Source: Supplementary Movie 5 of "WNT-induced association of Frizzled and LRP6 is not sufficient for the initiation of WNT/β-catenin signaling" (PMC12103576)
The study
The authors ask how WNT ligands act on two cell-surface receptors, Frizzled 5 (FZD5) and its co-receptor LRP6, at the start of WNT/β-catenin signalling. They compare ligands, mainly WNT-3A and WNT-16B, using energy-transfer assays, signalling readouts and single-molecule imaging.

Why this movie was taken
It is the late WNT-3A condition of a series that also has untreated, early WNT-3A, and early and late WNT-16B cells. Living CHO-K1 cells transiently express SNAP-FZD5 (SiR-647 dye, magenta) and Halo-LRP6 (R110 dye, green) at low density; overlap of the two appears white. Cells received 100 nM WNT-3A and were filmed late after addition (10-30 min in the movie legend, 11-25 min in the main text). Two-colour TIRF microscopy at 37 °C, single merged panel, raw images without tracks. Images were acquired every 33 ms (400 per sequence); this file has 100 frames, said to play in real time, but how they map onto the original sequence is not stated. No clock. Scale bar 10 µm.

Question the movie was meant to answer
How are FZD5 and LRP6 molecules distributed at the plasma membrane at this time, how do they move, and do they overlap?

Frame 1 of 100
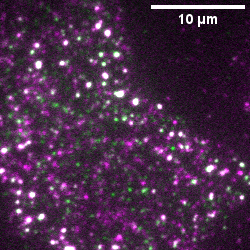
The basal plasma membrane of a CHO-K1 cell carries two WNT receptors: FZD5, a seven-pass receptor, and LRP6, its single-pass co-receptor. From other work, WNT-3A can bind both at once, FZD through its cysteine-rich domain and LRP6 through its extracellular propeller domains. Bringing them together recruits Dishevelled and Axin, promotes LRP6 phosphorylation and stabilises β-catenin; assemblies may grow into multi-receptor signalosomes or be internalised. The experiment asks whether, minutes after WNT-3A, the receptors still diffuse separately or share complexes, and how those move.

In this first frame the membrane holds two receptor populations. Many faint puncta carry only FZD5 or only LRP6, probably single molecules or small oligomers. Others are much brighter and contain both labels, so FZD5 and LRP6 sit within the same diffraction-limited spot, most conspicuously along the cell's margins, while the central membrane holds mostly dim, single-label spots. The brightest probably hold several copies of each receptor, consistent with ligand-driven clusters, though clathrin-coated pits or endosomes just beneath the membrane would look alike. Overlap does not prove binding, and without the untreated cell this frame cannot show that WNT-3A caused it. Mobility needs later frames: trapped assemblies should stay put while free receptors wander.

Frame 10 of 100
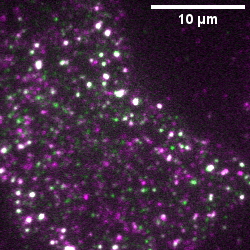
The FZD5–LRP6 assemblies are essentially immobile over this short interval, about 0.3 s if each movie frame is one 33 ms exposure. Almost every bright double-labelled spot, including the row along the cell's left margin, keeps its position to within a fraction of its own width and retains both labels. Co-diffusing pairs should have visibly wandered, so these receptors are probably held in large clusters, clathrin-coated pits or slow endosomes close to the membrane.

Trapping reaches beyond the assemblies. Roughly half of even the dim FZD5 and LRP6 puncta are still found in place after nine or ten exposures, several of them single-label, so confinement does not require visible co-receptor overlap. In the series' untreated cell, only about one in eight dim FZD5 puncta is. The remaining dim signals change by diffusion, flicker and noise, which cannot be separated for most individuals.

FZD5 signal weakens by about 15% across the cell, and some shared spots now look more LRP6-rich. With LRP6 staying in place, SiR bleaching is likelier than FZD5 leaving, so this is not evidence of dissociation.

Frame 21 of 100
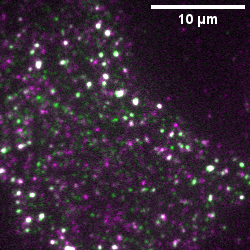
The FZD5–LRP6 assemblies stay trapped through a further ~0.36 s, if each frame is one exposure. The bright shared spots along both margins typically shift by less than 0.1 µm. FZD5 in the untreated cell of this series moves at about 0.1 µm²/s, which would typically carry it about 0.4 µm in that time. The anchoring therefore outlasts a momentary pause, though its cause (clustering, coated pits or slow endosomes) remains open.

Single-label signals come and go around them. Near the right margin, an FZD5-only punctum strengthens around frame 15, about 1 µm from fixed FZD5–LRP6 spots, and stays put without merging. A similar FZD5 spot lay about 0.3 µm away in the first frames and faded around frame 10, so this is probably the same small site becoming visible again, by dye recovery or local FZD5 exchange, rather than a new arrival. Deeper in the cell, a stationary LRP6 punctum loses half its signal within two or three frames, around 15–17, more like a bleaching step than escape.

FZD5 signal continues to fall at many shared spots while LRP6 persists. A punctum outside this cell's edge also loses FZD5 signal, strengthening the bleaching explanation; the LRP6-richer appearance still gives no evidence of dissociation.

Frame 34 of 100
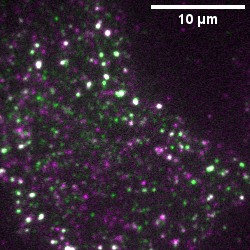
The FZD5–LRP6 assemblies remain trapped, and the brightest have now held position for about 1.1 s since the first frame, if each frame is one exposure. At the 0.1 µm²/s used earlier, free receptors would typically cover about 0.6–0.7 µm, so confinement is sustained, and both labels persist in most of these spots.

Trapping does not mean rigidity. Inland of the lower right margin, an elongated shared spot swings by roughly 40° around frames 28–31, with its ends shifting by about 0.2 µm. It probably contains two neighbouring assemblies or a locally mobile vesicle, although unequal blinking could mimic this.

FZD5 visits are brief. Near the left margin, extra FZD5 signal flares beside a stationary FZD5 punctum at frames 26–28, about 0.1 s, and again about 0.5 µm further along at frames 30–31 and 33–34. This may be FZD5 exploring a small patch of membrane or a blinking dye; it is not lasting capture.

A left-margin shared spot becomes LRP6-richer, but one at the lower edge looks FZD5-richer. Label ratios therefore do not shift uniformly; bleaching and blinking of few dyes could explain both directions.

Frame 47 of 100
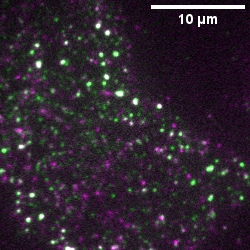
The FZD5–LRP6 assemblies still do not travel: most bright shared spots keep their positions, now for about 1.5 s since the start if each frame is one exposure. A receptor diffusing at 0.1 µm²/s would typically cover nearly 0.8 µm in that time, so the trapping is stable on this timescale.

Their label content keeps drifting. Near the right margin and inland of the upper margin, several spots become LRP6-dominated without moving, which still fits SiR bleaching. A FZD5-only punctum deeper in the cell also fades in place. Yet a few stationary LRP6-rich spots, one near the upper margin and one on the left, look more evenly double-labelled. Bleaching cannot add FZD5 signal, so FZD5 may have arrived there, although dye recovery or intensity noise could do the same.

Beside a bright shared assembly at the upper right margin, a FZD5-rich streak strengthens without visibly merging. It may be FZD5 moving within a confined strip of membrane; proximity alone does not show recruitment.

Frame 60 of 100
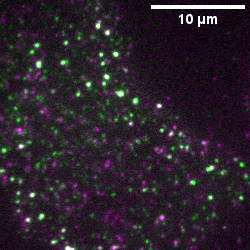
The FZD5–LRP6 assemblies stay anchored, now for about 1.9 s since the start if each frame is one exposure, but FZD5 beside them need not stay. The FZD5-rich streak next to the upper right margin assembly has gone, while the assembly keeps its place and gains no obvious FZD5. This weakens the idea of recruitment and suggests a transient visitor or bleaching.

Near the right margin, an elongated shared spot now shows an LRP6-rich end beside a more evenly labelled one, so some apparent single assemblies are probably close neighbours with different receptor content. Label ratios still move both ways: several upper-margin spots become LRP6-richer in place, whereas two others inland of that margin gain FZD5 signal, which bleaching alone cannot explain.

Confinement again does not need visible overlap. Deeper in the cell, an FZD5-only patch flickers in shape without travelling, and LRP6-rich puncta persist along a short arc, perhaps following a membrane or cytoskeletal boundary.

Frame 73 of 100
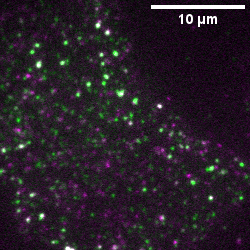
The FZD5–LRP6 assemblies remain anchored, now for about 2.4 s since the start if each frame is one exposure, yet their visible receptor content still changes. At the left margin, a stationary LRP6-rich spot regains FZD5 signal from about frames 63–68, after a dip lasting only a few frames, and returns to the level it had before frame 58. Loss and recovery at the same fixed spot fits blinking or partial recovery of SiR dyes at least as well as FZD5 leaving and another joining.

Just inland, a bright shared assembly and its LRP6-rich neighbour stay joined by a faint LRP6 link, as in earlier frames. Overlapping blur from two close sites, LRP6 moving between them, or a tubular endosome would all look alike; neither spot travels, so they have not fused.

Nearby, another shared spot loses about half its LRP6 signal over frames 65–70, and its FZD5 signal drops in the same frames. Independent bleaching could coincide by chance, but part of the assembly leaving the membrane together is also possible.

The LRP6 arc deeper in the cell looks patchier in single exposures, but its average signal has not fallen, so a membrane fold or cytoskeletal boundary remains possible.

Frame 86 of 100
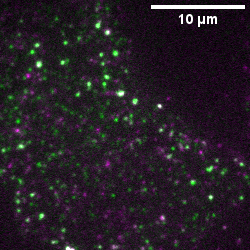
The FZD5–LRP6 assemblies remain anchored, now for about 2.8 s since the start if each frame is one exposure. A receptor diffusing freely at 0.1 µm²/s would typically cover about 1 µm in that time, yet the bright margin spots stay in place.

FZD5 signal falls at several of these stationary sites, including ones near the upper tip and along the lower left margin, which fits SiR bleaching better than coordinated dissociation. The left-margin spot that had regained FZD5 loses about half of it in one step at frame 86, as expected when one or a few dyes switch off. One lower left assembly instead loses LRP6 faster than FZD5, about 40% of it, so R110 loss also changes the ratios.

Near the right margin, an FZD5-only punctum largely disappears beside a fixed LRP6-rich spot, with no visible track between them. That spot gains little FZD5 signal at most, so bleaching or escape is likelier than capture.

At the left margin, the link between the shared assembly and its LRP6-rich neighbour fluctuates, and the neighbour weakens. LRP6 exchange or a tubular endosome remains possible, but overlapping blur from two close, fluctuating spots seems at least as likely.

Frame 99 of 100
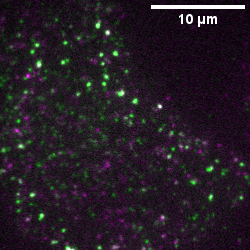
The FZD5–LRP6 assemblies remain anchored to the end of the movie, about 3.2 s after the start if each frame is one exposure. Bright shared spots end a median of about 0.06 µm from where they began, whereas a receptor diffusing freely at 0.1 µm²/s would typically cover about 1.1 µm.

Their visible content still changes site by site. At the lower left margin, a stationary LRP6-rich spot gains FZD5 signal around frames 89–91 and keeps most of it. The same site was rich in FZD5 until about frame 46 and flared briefly around frames 56–58, so recovery of a dark SiR dye already there is at least as likely as a new FZD5 arriving. A fixed neighbour about 2 µm away loses its remaining weak FZD5 signal from about frame 91, most simply by bleaching.

Deeper in the cell, LRP6 forms a chain about 2–3 µm long, in the same place as the arc seen before. A pattern held this long makes a membrane fold, cytoskeletal boundary or tubular endosome plausible.

The movie thus shows durable confinement and partial overlap, but cannot by itself establish receptor binding or WNT-3A dependence.

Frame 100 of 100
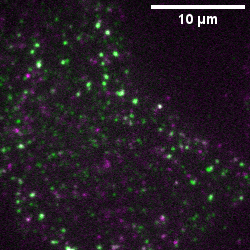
The receptor system does not visibly change in this last step, probably a single 33 ms exposure. The anchored FZD5–LRP6 assemblies hold their places, but this adds little: even a receptor diffusing at 0.1 µm²/s would typically move only about 0.1 µm, less than the width of a spot. Among the dim receptors, many faint signals appear or vanish between the two exposures, a mix of diffusion, blinking and noise that cannot be separated here.

The step does show how unsteady label content is. FZD5 signal drops by about a quarter at one bright assembly near the upper tip, yet rises clearly at others, including one along the lower left margin and one at the lower edge. About as many shared sites gain as lose, so there is no coordinated departure. Single-frame ratio changes therefore say little about binding. The short LRP6 chain deeper in the cell is still present, though patchy.

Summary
FZD5 and LRP6 are the two receptors that WNT-3A can bridge to start β-catenin signalling. From other work, bridging recruits Dishevelled and Axin, and LRP6 may cluster in large clathrin-coated structures through AP2 (PMC12095580). Minutes after WNT-3A, this membrane holds bright FZD5–LRP6 assemblies, densest near the cell margins, among many dim, often single-label puncta. Over frames 1–100 (about 3.3 s if each frame is one exposure), nearly all bright assemblies stay in place, moving a median of about 0.06 µm, and many dimmer puncta are also slow. The assemblies are probably multi-receptor clusters, coated structures or slow endosomes.

Across the cell FZD5 signal falls to about 30% and LRP6 to about 60% of its start, so most shared sites end LRP6-rich without travelling. Bleaching explains this best: FZD5 signal also falls to about 40% in the untreated cell, where receptors hardly overlap. A few left-margin sites regain FZD5 (frames 63–68 and 89–91), but each had carried FZD5 before, and the first loses it again at frame 86, so dye blinking is as likely as exchange. No neighbouring spots clearly fuse.

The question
Largely yes. Frame 1 shows the distribution best: about half of the detectable FZD5 spots coincide with LRP6, against about 6% expected by chance, with bright shared spots toward the margins and dim, often separate puncta inland. Spots that could be followed for at least 0.5 s are mostly confined: median diffusion is about 0.003–0.004 µm²/s for FZD5, whether shared or alone, and about 0.01 µm²/s for LRP6 alone. Fast, dim receptors are underrepresented because they are hard to follow. No shared spot was found travelling far for that long, although the authors' tracked version (Movie 6) draws some shared tracks inland that wander.

The companion movies, one cell each, give context. Untreated receptors overlap at chance level, lack bright shared assemblies, and FZD5 moves at about 0.1 µm²/s. Overlap is about 33% early after WNT-3A and 14% late after WNT-16B. This agrees with WNT-3A gathering and immobilising both receptors, but single cells cannot prove it, and overlap cannot prove binding.

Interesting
First, bright shared assemblies are about three to four times denser within 4 µm of the cell edge than more than 7 µm inland. Adhesions, coated structures or better access to ligand could gather receptors there. The pattern is clear in this cell, its cause unknown. Co-imaging clathrin and paxillin, with and without WNT-3A, would test it.

Second, FZD5 loss is uneven: one bright assembly on the upper right margin stays double-labelled through frame 100, while its nearest bright neighbour becomes LRP6-rich. Sites may hold different FZD5 copy numbers, or exchange receptors. Confidence is low, because display saturation hides early losses at the brightest spots, and bleaching and blinking mimic exchange. Fixed-cell controls, swapped dyes and FRAP would help.

Third, some single-label spots stay confined, including an FZD5-only one inland of the left margin, persisting with small shifts through frames 60–100. In the late WNT-16B cell, FZD5 is also slow (about 0.01 µm²/s) although few spots overlap LRP6 and LRP6 stays mobile. FZD5 confinement may therefore not need the co-receptor, though unlabelled or endogenous partners could be present; confidence is moderate. Tracking FZD5 in LRP5/6-knockout cells would test this.

